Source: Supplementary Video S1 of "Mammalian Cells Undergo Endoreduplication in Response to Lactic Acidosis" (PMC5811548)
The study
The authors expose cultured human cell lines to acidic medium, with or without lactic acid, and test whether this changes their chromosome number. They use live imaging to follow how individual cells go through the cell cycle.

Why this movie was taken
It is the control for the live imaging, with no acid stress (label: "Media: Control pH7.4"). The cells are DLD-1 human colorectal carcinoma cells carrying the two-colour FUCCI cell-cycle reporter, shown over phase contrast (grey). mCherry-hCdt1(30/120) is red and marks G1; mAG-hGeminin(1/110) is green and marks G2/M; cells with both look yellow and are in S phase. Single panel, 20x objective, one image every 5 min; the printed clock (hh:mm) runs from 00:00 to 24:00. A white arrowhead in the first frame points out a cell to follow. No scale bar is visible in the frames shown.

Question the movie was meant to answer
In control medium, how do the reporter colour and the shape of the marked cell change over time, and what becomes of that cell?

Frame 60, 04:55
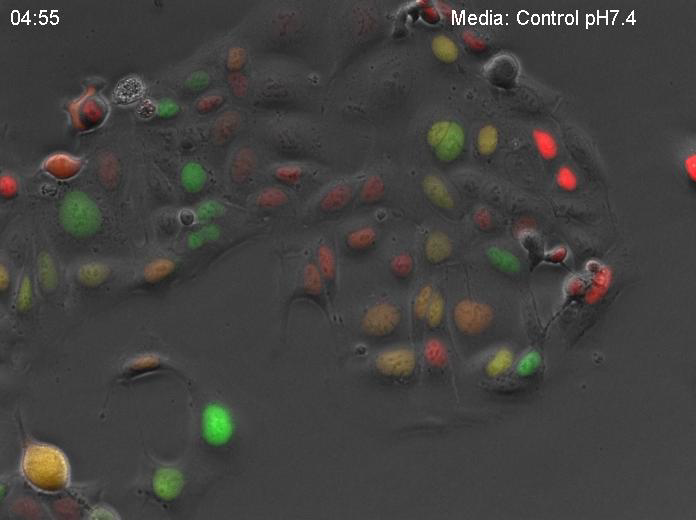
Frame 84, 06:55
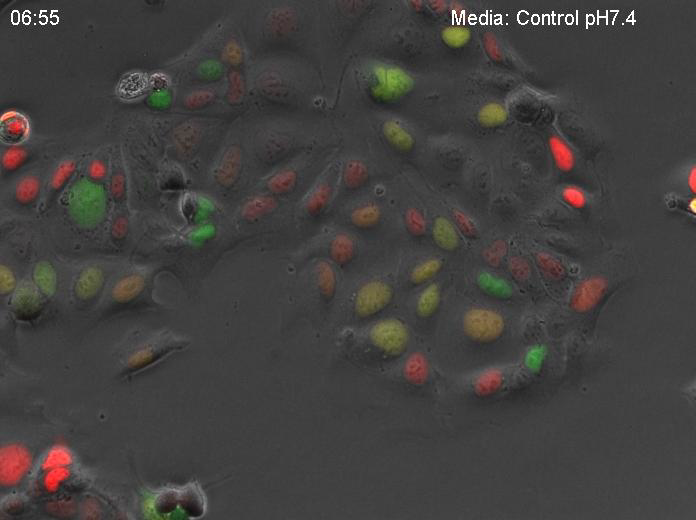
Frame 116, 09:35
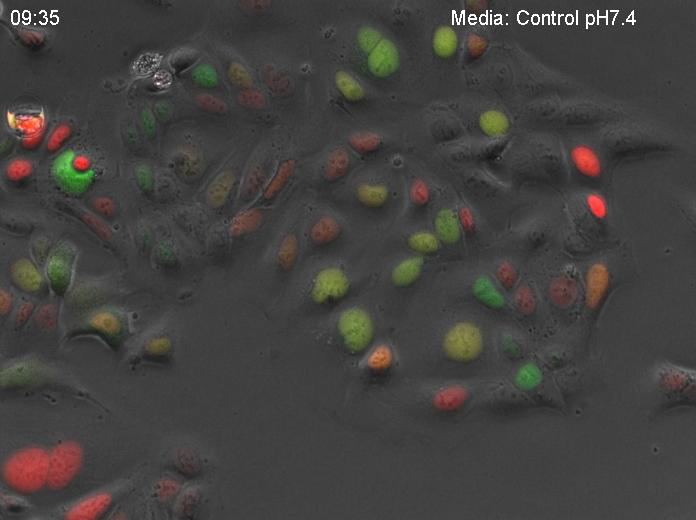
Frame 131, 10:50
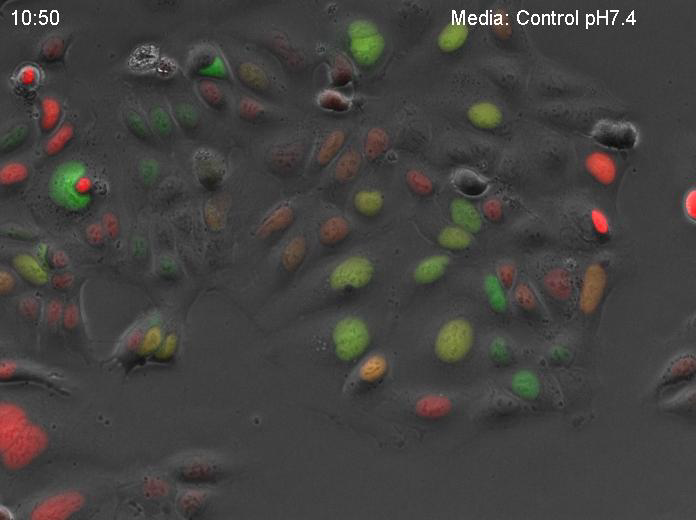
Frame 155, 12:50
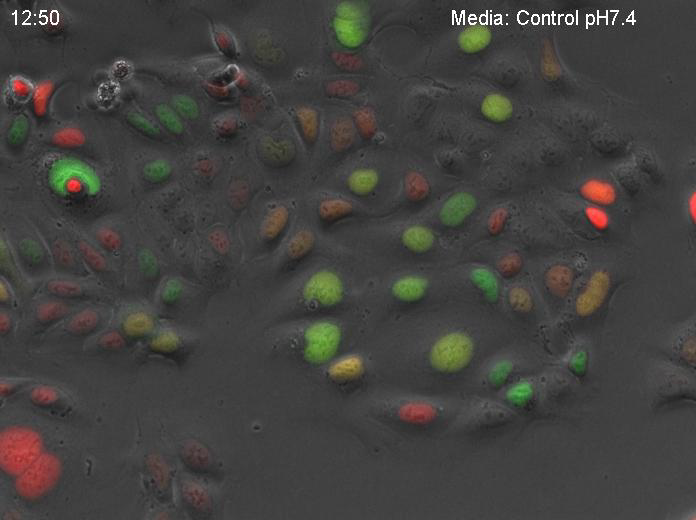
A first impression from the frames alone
A control cell loses geminin without mitosis, then starts a second geminin rise. Seen: geminin drains over about three hours (03:20-06:15) while the cell keeps one flat nucleus and steady Cdt1. It never rounds or splits, stays Cdt1-only for about ten hours, and regains geminin from about 17:15. It is double-positive at 24:00, still one cell with an enlarged nucleus. Known: rounded cells here lose geminin in about 5-20 min at mitotic exit, and APC/C-Cdh1 reactivation in G2 can cause mitotic bypass. Inference: this is spontaneous mitotic skipping followed by endoreplication, so whole-genome doubling would occur without acid. That bears directly on the baseline for the study. An aborted S phase without full replication is the main alternative.

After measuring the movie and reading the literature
One untreated cancer cell skips its division
In the control movie, one unstressed colon cancer cell (the only one found, against roughly 25 seen rounding or dividing) slowly lost its S/G2 marker without dividing, stayed in a G1-like state for about nine and a half hours, and then began to regain the marker, although the paper plots no such event in controls.

No DNA stain or replication marker exists for this movie, so genome doubling is untested. What can be tested is whether one control cell lost geminin without dividing. It did: 1 cell, in the only control movie.

A FUCCI cell normally gains geminin (green) through S and G2, rounds, loses it within minutes, and leaves two red daughters. This cell, bright yellow at time zero, holds its geminin for almost four hours and then drains: 90% of plateau at 03:45, half at 05:10, 10% at 06:10, none by 06:30. Cdt1 (red) does not fall. Every frame from 38 to 85 shows one sharply bounded nucleus going from yellow to red, with no rounding and no second daughter. Bleaching or focus is excluded, because the neighbouring nucleus stays green. The cell remains red-only for about nine and a half hours. Green returns, stays above threshold from 17:15, and is still rising at 24:00 as the nucleus grows from about 800 to 1150 pixels.

Was it in G2? Probably, but the evidence is mixed. For: its integrated green was nearly flat at a level that takes nine to ten hours to build at its later rate. Against: its nucleus before the loss was smaller than most strongly green nuclei (19th percentile of 21 tracks), and its integrated green was well below what the marked cell reached before mitosis. Its large G1-like nucleus proves nothing, since the marked dividing cell was as large. An aborted S phase keeps about a one in four chance.

The event is rare here: one of nine viewed detector hits, against roughly 25 divisions or roundings counted by eye. In acid-exposed movies, 14 of 19 viewed hits show the same drain, which the authors call endoreduplication.

The paper plots controls as 100% division, among at least 50 cells in each of two replicates, which speaks against a sizeable basal rate. So does its karyotyping: about 10% polyploids, of which a few percent carry diplochromosomes. Yet this cell sits unlabelled in the Fig 4a stills. It may have been left out because it was already in S/G2 at the start.

The process is known. PMC7619399 describes slow, Cdh1-dependent geminin loss, a G1-like gap and S re-entry under replication stress. What remains new is one unreported case in an untreated control. Its cause is untested; medium change or light may have triggered it. It gives no rate and does not weaken the large acid effect.

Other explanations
1. Aborted S phase: geminin lost before replication finished, then S resumed or restarted (about 0.25). For: colour cannot separate S from G2 in this line, since Cdt1 signal persists to mitosis; small pre-loss nucleus and lower integrated green than the marked cell. Against: near-plateau green for 3.5 h.
2. Missed brief mitosis or identity swap (<0.02). Mitoses in this field show dispersal, rounding and two daughters over several frames; no frame from 38 to 85 does.
3. Bleaching, focus or display scaling (<0.02). The adjacent nucleus stays green, others gain green, and red in the same nucleus does not fall.
4. Fusion or overlap producing the second rise (about 0.02). One outline, gradual rise over 7 h.
5. Geminin rise without real DNA synthesis (about 0.05). Not testable without a replication marker; the nucleus grows with it.
6. Culture stress as trigger (medium swap at the start, light, prior damage or prior polyploidy). This is a rival to the word 'spontaneous', not to the event, and is untested.

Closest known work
Nearest: PMC7619399 (opened, passages). FUCCI plus H2B in U2OS; cyclin E or aphidicolin causes geminin loss without mitosis, half-time about 230-254 min (about 2-8 h) against about 64 min in mitosis, Cdh1-dependent, then a G1-like gap and S re-entry. Same sequence. Differs: induced replication stress, a p53-proficient line, DNA content measured; control cells in the passages read entered and exited mitosis.
PMC5811548 (source, opened): same line, reporter and sign, but only with acid; controls plotted at 0%.
PMC5755723 (opened, passages): FUCCI in H322 with 14-3-3gamma, 8% mitotic bypass; controls (n=78) were scored and plotted, and the control value was not in the passages read, so it may already show basal bypass.
PMC12316910 (abstract only, not opened): G2 damage gives mitotic bypass and tetraploid G1 arrest.
What is left as new: one unreported case in an untreated DLD-1 control that the source plots as zero. Seven abstract searches found no direct report but cannot exclude one.

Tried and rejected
- Automatic search for slow green loss in S1: 11 hits. Nine were viewed: this cell holds up, the other 8 are mitoses, identity swaps or tangled neighbours. Two short ones (tracks 386, 575; 0.2-0.3 h, large area drop) were not viewed.
- Tracks ending while green: 72, of which 60 were viewed. Roughly 25 rounded or divided (eye count, not exhaustive), others were track breaks or cells leaving view; no second slow drain. The search misses cells with little red, so the denominator is incomplete.
- Automatic G1-to-S cohort: found only one track, useless.
- Area as proof of tetraploidy: rejected, since the marked dividing cell is as large in G1; the pre-loss area points weakly the other way.
- S4: only the first 400 of 566 decoded frames were analysed.

